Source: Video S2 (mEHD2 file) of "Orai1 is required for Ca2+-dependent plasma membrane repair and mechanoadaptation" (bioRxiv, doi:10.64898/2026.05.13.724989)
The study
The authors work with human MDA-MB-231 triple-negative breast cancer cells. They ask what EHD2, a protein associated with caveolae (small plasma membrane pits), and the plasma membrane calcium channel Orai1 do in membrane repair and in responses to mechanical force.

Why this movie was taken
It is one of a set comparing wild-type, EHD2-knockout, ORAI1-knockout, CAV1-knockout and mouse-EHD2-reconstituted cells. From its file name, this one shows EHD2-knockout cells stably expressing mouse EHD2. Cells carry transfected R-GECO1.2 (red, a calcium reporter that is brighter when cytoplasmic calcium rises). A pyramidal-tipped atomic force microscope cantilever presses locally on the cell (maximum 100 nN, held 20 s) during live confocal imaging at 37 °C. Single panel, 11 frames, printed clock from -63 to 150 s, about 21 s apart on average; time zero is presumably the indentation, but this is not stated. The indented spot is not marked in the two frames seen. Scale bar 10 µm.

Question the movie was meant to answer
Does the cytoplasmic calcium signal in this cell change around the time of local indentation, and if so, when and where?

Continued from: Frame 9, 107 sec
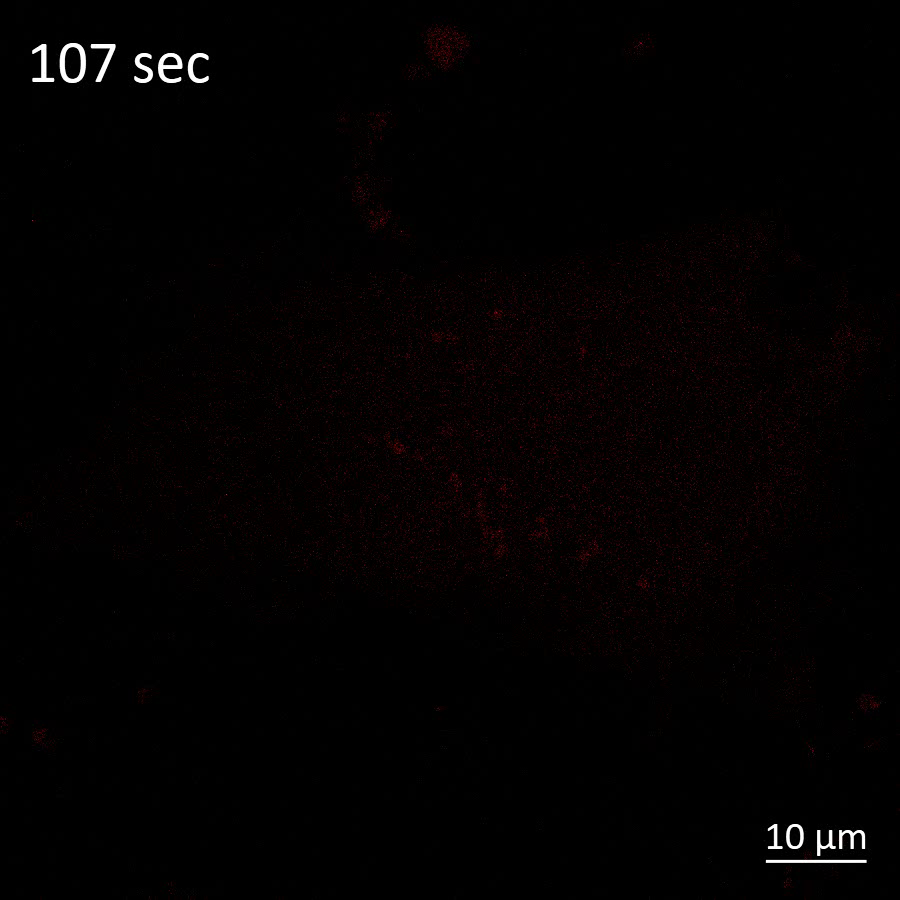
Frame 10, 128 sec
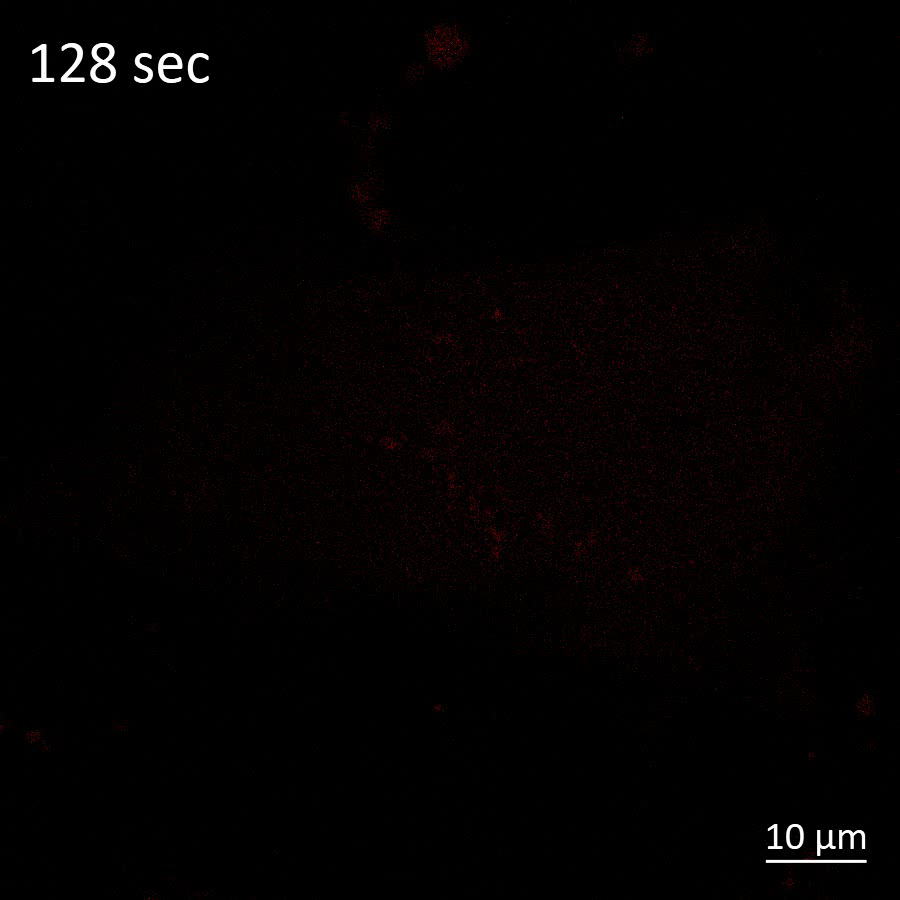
The cell is still holding cytoplasmic calcium at rest, with R-GECO1.2 as faint as at 107 s. Its quiet period after the single transient now spans about 107 s, longer than the baseline recorded before it. This suggests a return to the earlier steady state, but it adds nothing on whether calcium first entered through a tear or through channels.

The outermost punctum has reversed, moving roughly 1.1 µm back toward the cell interior after its outward run, slowdown and pause. If it is the same organelle throughout, that back-and-forth path fits kinesin and dynein alternating on a microtubule, or a loose tether. The punctum at the other end has instead kept its heading, now about 2 µm from the former dent, where the faint spot remains fixed. The difference suggests the organelles are steered separately rather than by one cell-wide cue. One punctum near the upper edge of the cell body has hardly moved, so the whole cell has not simply drifted. Some neighbours look dimmer, but slight focus changes or noise could explain that.

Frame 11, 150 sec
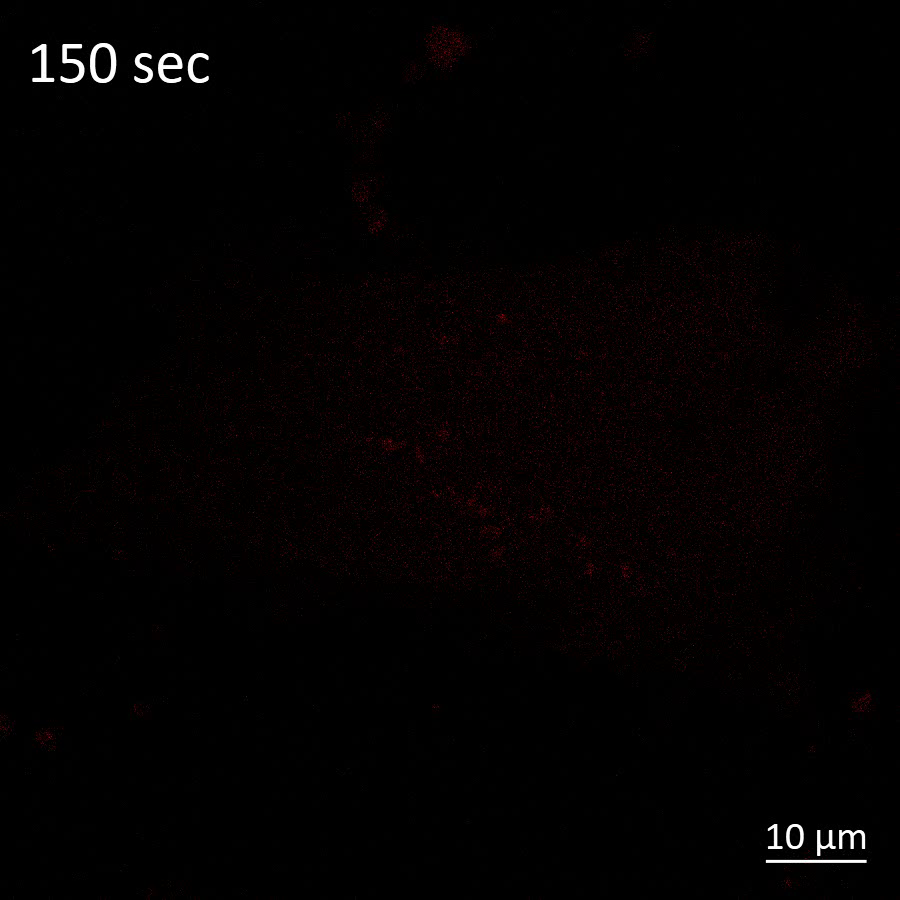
The cell ends the recording still at calcium rest, with R-GECO1.2 faint and close to its level at 128 s; the pressed half is now back at its own baseline, so whatever lowered it after the transient was reversible. Over the whole movie the cell made one visible cell-wide calcium transient, absent at -20 s, strong at 0 s and gone by 21 s, then stayed quiet for about 130 s. The dent seen only at 0 s, in the region of strongest rise, ties the transient to indentation, but 21 s sampling may have missed the true peak. The movie cannot show whether calcium came through a tear, channels or from stores, or whether mouse EHD2 shaped the response.

The organelles are still shuffling. The outermost punctum moved about 1 µm further inward, extending its reversal, and a separate spot now lies roughly 3 µm from its neighbour; fission, movement or a focus shift could each explain this. The punctum at the other end has closed to about 1.6 µm from the former dent, beside the faint fixed spot, after approaching in every interval since 43 s. Most of the arc has not followed, so wound-directed lysosome delivery is a possibility resting on one organelle.

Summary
This EHD2-knockout cell reconstituted with mouse EHD2 held cytoplasmic calcium low, raised it once across the whole cell as it was dented, and restored it quickly. R-GECO1.2 was faint and steady from -63 to -20 s, about ninefold brighter at 0 s, at or slightly below baseline by 21 s, and quiet from 43 to 150 s. Such a rise requires calcium entry, release from the ER, or both. From other work, tears, mechanosensitive channels and store-operated Orai1 can supply entry, while plasma membrane pumps and SERCA clear it. EHD2 stabilises caveolae and, in triple-negative lines, supports surface Orai1 (PMC9988264). The fast return suggests that the source closed or shrank until the pumps overtook it; the movie cannot tell channel closure from resealing of a small tear. Small puncta, probably lysosomes, did not brighten with the cytosol. Most kept rearranging locally, but one travelled toward the dented site.

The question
Yes: cytoplasmic calcium clearly changes with indentation. The contrast between -20 and 0 s shows the rise, 21 s shows recovery, and 43 to 150 s show no second response. Extracellular debris did not brighten, so a detection change is unlikely. A dark hollow about 3 µm long appears only at 0 s, most likely the tip's dent; the companion movies show similar hollows at their time zero. It lies in the narrower half, where the signal rose about thirteenfold against six- to sevenfold in the broad half, so the rise was strongest around contact and had already reached the far margins. No frame catches it spreading, and sampling every 21 s leaves onset, true peak and duration uncertain. One cell cannot show what EHD2 or Orai1 contributes; the single wild-type, EHD2-knockout, ORAI1-knockout and CAV1-knockout companion cells also show a transient, so neither protein looks strictly required for some rise.

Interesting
First, the narrower half was the dimmer half at rest but the brighter at 0 s, then fell about a fifth below its own baseline at 21–43 s and recovered by 150 s, while the broad half barely dipped. The reversal fits calcium starting near the dent, and perhaps a slower nuclear rise in the broad half; confidence is moderate. The dip could be pump overshoot, reporter lost and replaced by diffusion, thinning under the tip, or focus; confidence is low. Subsecond imaging with a calcium-insensitive volume marker would test this.

Second, calcium cleared within about 21 s without a visible plateau. Recovery is clear, but its mechanism is a guess. Membrane-impermeant dye entry would test for a tear, and calcium-free medium, Orai1 block or SERCA inhibition would separate entry, release and clearance. Varying the hold would distinguish adaptation from release of load.

Third, a faint immobile spot appeared at the former dent by 21 s and persisted, and one punctum approached that site in every interval after 43 s, from about 7 to 1.6 µm. Both could reflect membrane repair, as lysosomes fuse during repair in other cells (PMC4814109), but the spot may be a scar or trapped reporter, and another punctum ran about 4 µm away before reversing. The spot and approach are fairly clear; recruitment is a low-confidence reading. Lysosomal and repair markers, rapid tracking and unindented controls would test it.

